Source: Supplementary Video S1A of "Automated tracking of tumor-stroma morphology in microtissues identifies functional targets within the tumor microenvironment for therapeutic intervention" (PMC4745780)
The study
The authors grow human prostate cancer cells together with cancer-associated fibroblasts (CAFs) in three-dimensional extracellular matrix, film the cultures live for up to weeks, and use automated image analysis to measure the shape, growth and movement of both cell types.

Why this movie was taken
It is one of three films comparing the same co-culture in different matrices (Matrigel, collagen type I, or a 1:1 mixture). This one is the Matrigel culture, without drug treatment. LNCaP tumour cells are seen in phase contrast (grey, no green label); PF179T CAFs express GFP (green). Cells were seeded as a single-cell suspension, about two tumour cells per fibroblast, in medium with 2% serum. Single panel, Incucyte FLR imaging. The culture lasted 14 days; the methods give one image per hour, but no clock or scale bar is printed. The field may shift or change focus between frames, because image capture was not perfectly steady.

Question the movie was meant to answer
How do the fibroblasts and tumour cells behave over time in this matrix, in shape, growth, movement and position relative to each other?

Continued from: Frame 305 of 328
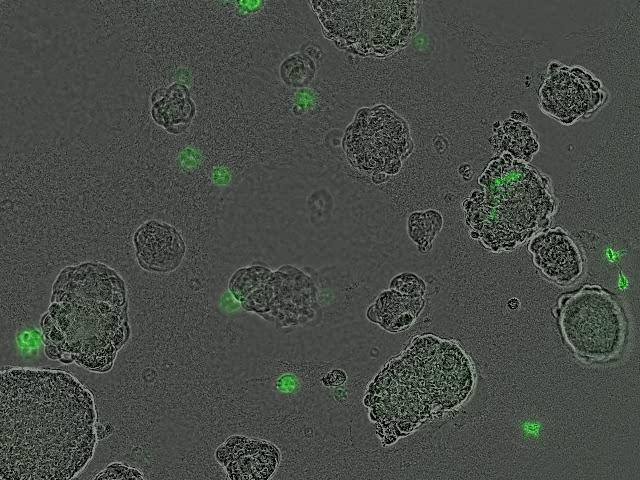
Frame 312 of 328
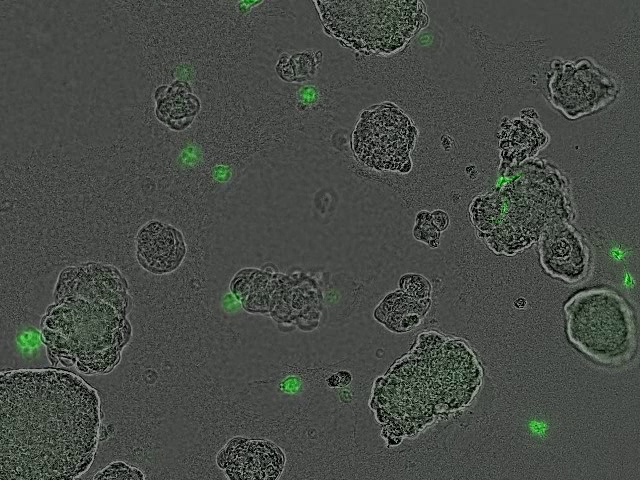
The CAF signal on the hub right of centre is concentrating at a tumour–tumour junction while the joined LNCaP assembly tightens. Over about seven hours the brightest GFP shifts from a broad streak to a compact focus at the hub's upper-left margin, beside its junction with the small granular cluster, and the hub's edge becomes notched there. Contraction toward a firm adhesion would fit, though a CAF settling into an existing cleft would look similar. Its lower arm remains visible, so the fading I noted earlier was probably an optical-section effect rather than withdrawal.

On the opposite side, the smooth oval cluster passes from narrow contact to a broad, pressed interface, most of it within about four hours. Cadherin adhesion probably spreads this contact, with growth or CAF tension possibly helping, but a boundary persists, so fusion is incomplete.

The far-right CAFs show no continuous link in this view; withdrawal and defocus are both possible. The upper-right LNCaP cluster remains pointed and puts out small buds along one side without any visible CAF contact, showing that tapering alone does not demonstrate CAF pulling.

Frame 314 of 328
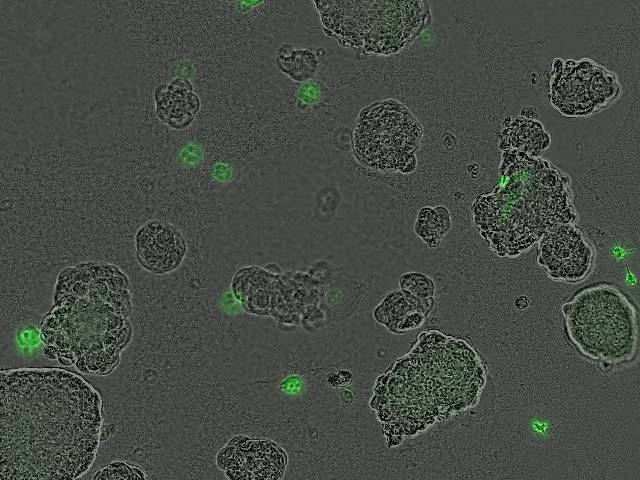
LNCaP cohesion holds the joined assembly together over these two hours, and neither population takes a clear biological step. The hub right of centre keeps both neighbouring clusters attached through a strong focus loss and recovery. The formerly smooth lower partner now shows a granular interior and uneven margin, and the notches beside its junction remain, so it adheres without having fused. The small cluster left of the hub looks more compact, its separate upper lobe less distinct. Cadherin adhesion and cortical tension could draw it in, but a slightly different optical section could do the same.

The CAF on the hub stays concentrated at the notch by the upper tumour–tumour junction, with its fainter arm still over the tumour cells, which suggests persistent anchorage there. At far right, the lower CAF again points a thin process at its partner, so its absence a little earlier may simply have been defocus. The isolated lower-right CAF resolves as star-shaped, with short processes but no spindle.

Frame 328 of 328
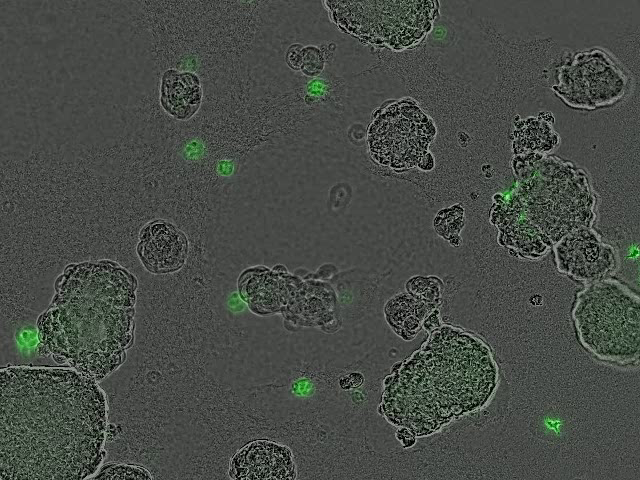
LNCaP cohesion is now linking neighbouring clusters into larger assemblies. The grape-like left cluster meets the largest lower-left one within about four hours and then presses against it along a broad front. Right of centre, the lower mass and the two-lobed cluster above it meet through a small cellular bridge by about six hours and stay joined; the bridge forms where a dense, granular body had sat at the upper cluster's edge. Meanwhile, the hub's lower partner bulges toward the large oval cluster and reaches it by about 12 hours, forming a chain whose boundaries remain. Growth probably brings these clusters close, and cadherin adhesion then holds them. No star-shaped or spindle CAF visibly spans any new contact, although the bridging body shows weak signal in the GFP channel, so its identity is uncertain.

The hub CAF stays anchored near the notch with scattered GFP over the tumour cells. Most other CAFs remain rounded or star-shaped; the lower far-right one leaves the field with the drifting view.

Overall, in this Matrigel culture LNCaP cells built expanding, cohesive clusters, while CAFs spread poorly, several were apparently lost, and their organising influence was local and intermittent.

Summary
LNCaP cells build tissue by dividing and holding together, probably through cadherin junctions and cortical tension; CAFs can add local traction only when they grip matrix or neighbours. Both types began rounded (0 h). By about 41 h tumour cells formed compact groups, while CAFs became knobbly without spreading. From about 47 to 155 h, CAFs extended short or branched processes, and some moved or approached tumour cells, but many extensions withdrew. Between about 166 and 207 h, CAF-containing tumour groups in the lower field joined, then consolidated into a notched mass by about 262 h, although the CAFs' GFP there had vanished by about 213 h. Several other CAFs lost GFP abruptly, probably by dying. LNCaP clusters enlarged throughout, including those without visible CAF contact. From about 255 to 302 h, one or two CAFs attached to and spread over the cluster right of centre. By about 327 h that cluster headed a chain of joined but still bounded tumour bodies, and the two large left clusters had met. Cohesion and growth therefore dominated, with intermittent CAF influence.

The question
The movie answers well on shape and growth. LNCaP cells progress from single cells and small groups (frame 1) to multicellular clusters (139) and large masses (238–328); tumour-covered area rises about sixfold by 263. Bright CAF bodies fall from about 28 to 15–18, partly by leaving the field. Loss of CAFs relative to tumour cells was also seen in LNCaP–CAF spheroids [PMC5037737]. In the paper's collagen and mixed-gel films, the same CAFs extend long processes by about 40 h, so poor spreading here reflects the matrix. Movement is mostly limited; a few CAFs crawl (130–167). Part of the shared drift belongs to the gel: cells and gel texture draw together by about 10% over the first 100 h and spread apart again after about 230 h. The mixed gel converges similarly early, so this is not specific to Matrigel, and its cause is unknown. In position, most CAFs stay outside or beside tumour clusters; some sit at junctions or over one cluster (263–328). CAF traction is plausible in the lower-group fusion (167–208) but unproven. Focus shifts, overlap in depth and missing single-type controls limit conclusions about invasion, death and causation.

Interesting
1. LNCaP clusters grow unequally. Some become huge, whereas a doublet touching a CAF at upper centre (139) is still a small two-lobed body at 328. Initial cell number, clonal differences or local CAF signals could explain this. The difference is clear, its cause uncertain. Clonal barcoding, division tracking and CAF-free cultures would test it.

2. CAFs spread over one tumour mass while gel-surrounded CAFs mostly stay compact. A CAF tethers itself to the rim by a thin process (256), reaches it (about 280), and a branched streak follows (295–328). Tumour surfaces or their deposited matrix may offer better adhesion. Confidence is moderate, from one cluster. Confocal imaging, fibronectin staining and integrin blocking could distinguish surface spreading from invasion.

3. CAFs are often lost abruptly, most of the GFP going within about an hour (151–152, 180–181, 213–214, 249–250), some at tumour contacts and some without. Membrane rupture after anchorage-poor culture is likely, tumour-induced death possible. A membrane-impermeant dye, caspase reporter and CAF-only cultures would decide.

4. Large LNCaP clusters gain a diffuse signal in the GFP channel without CAF outlines: none at 89, weak by 239, stronger by 328, and also in the mixed gel. Autofluorescence from thick or stressed tissue is likely, with buried CAFs less likely; confidence is moderate. LNCaP-only cultures, spectral imaging and anti-GFP sections would decide, and would show whether automated CAF counts are affected.

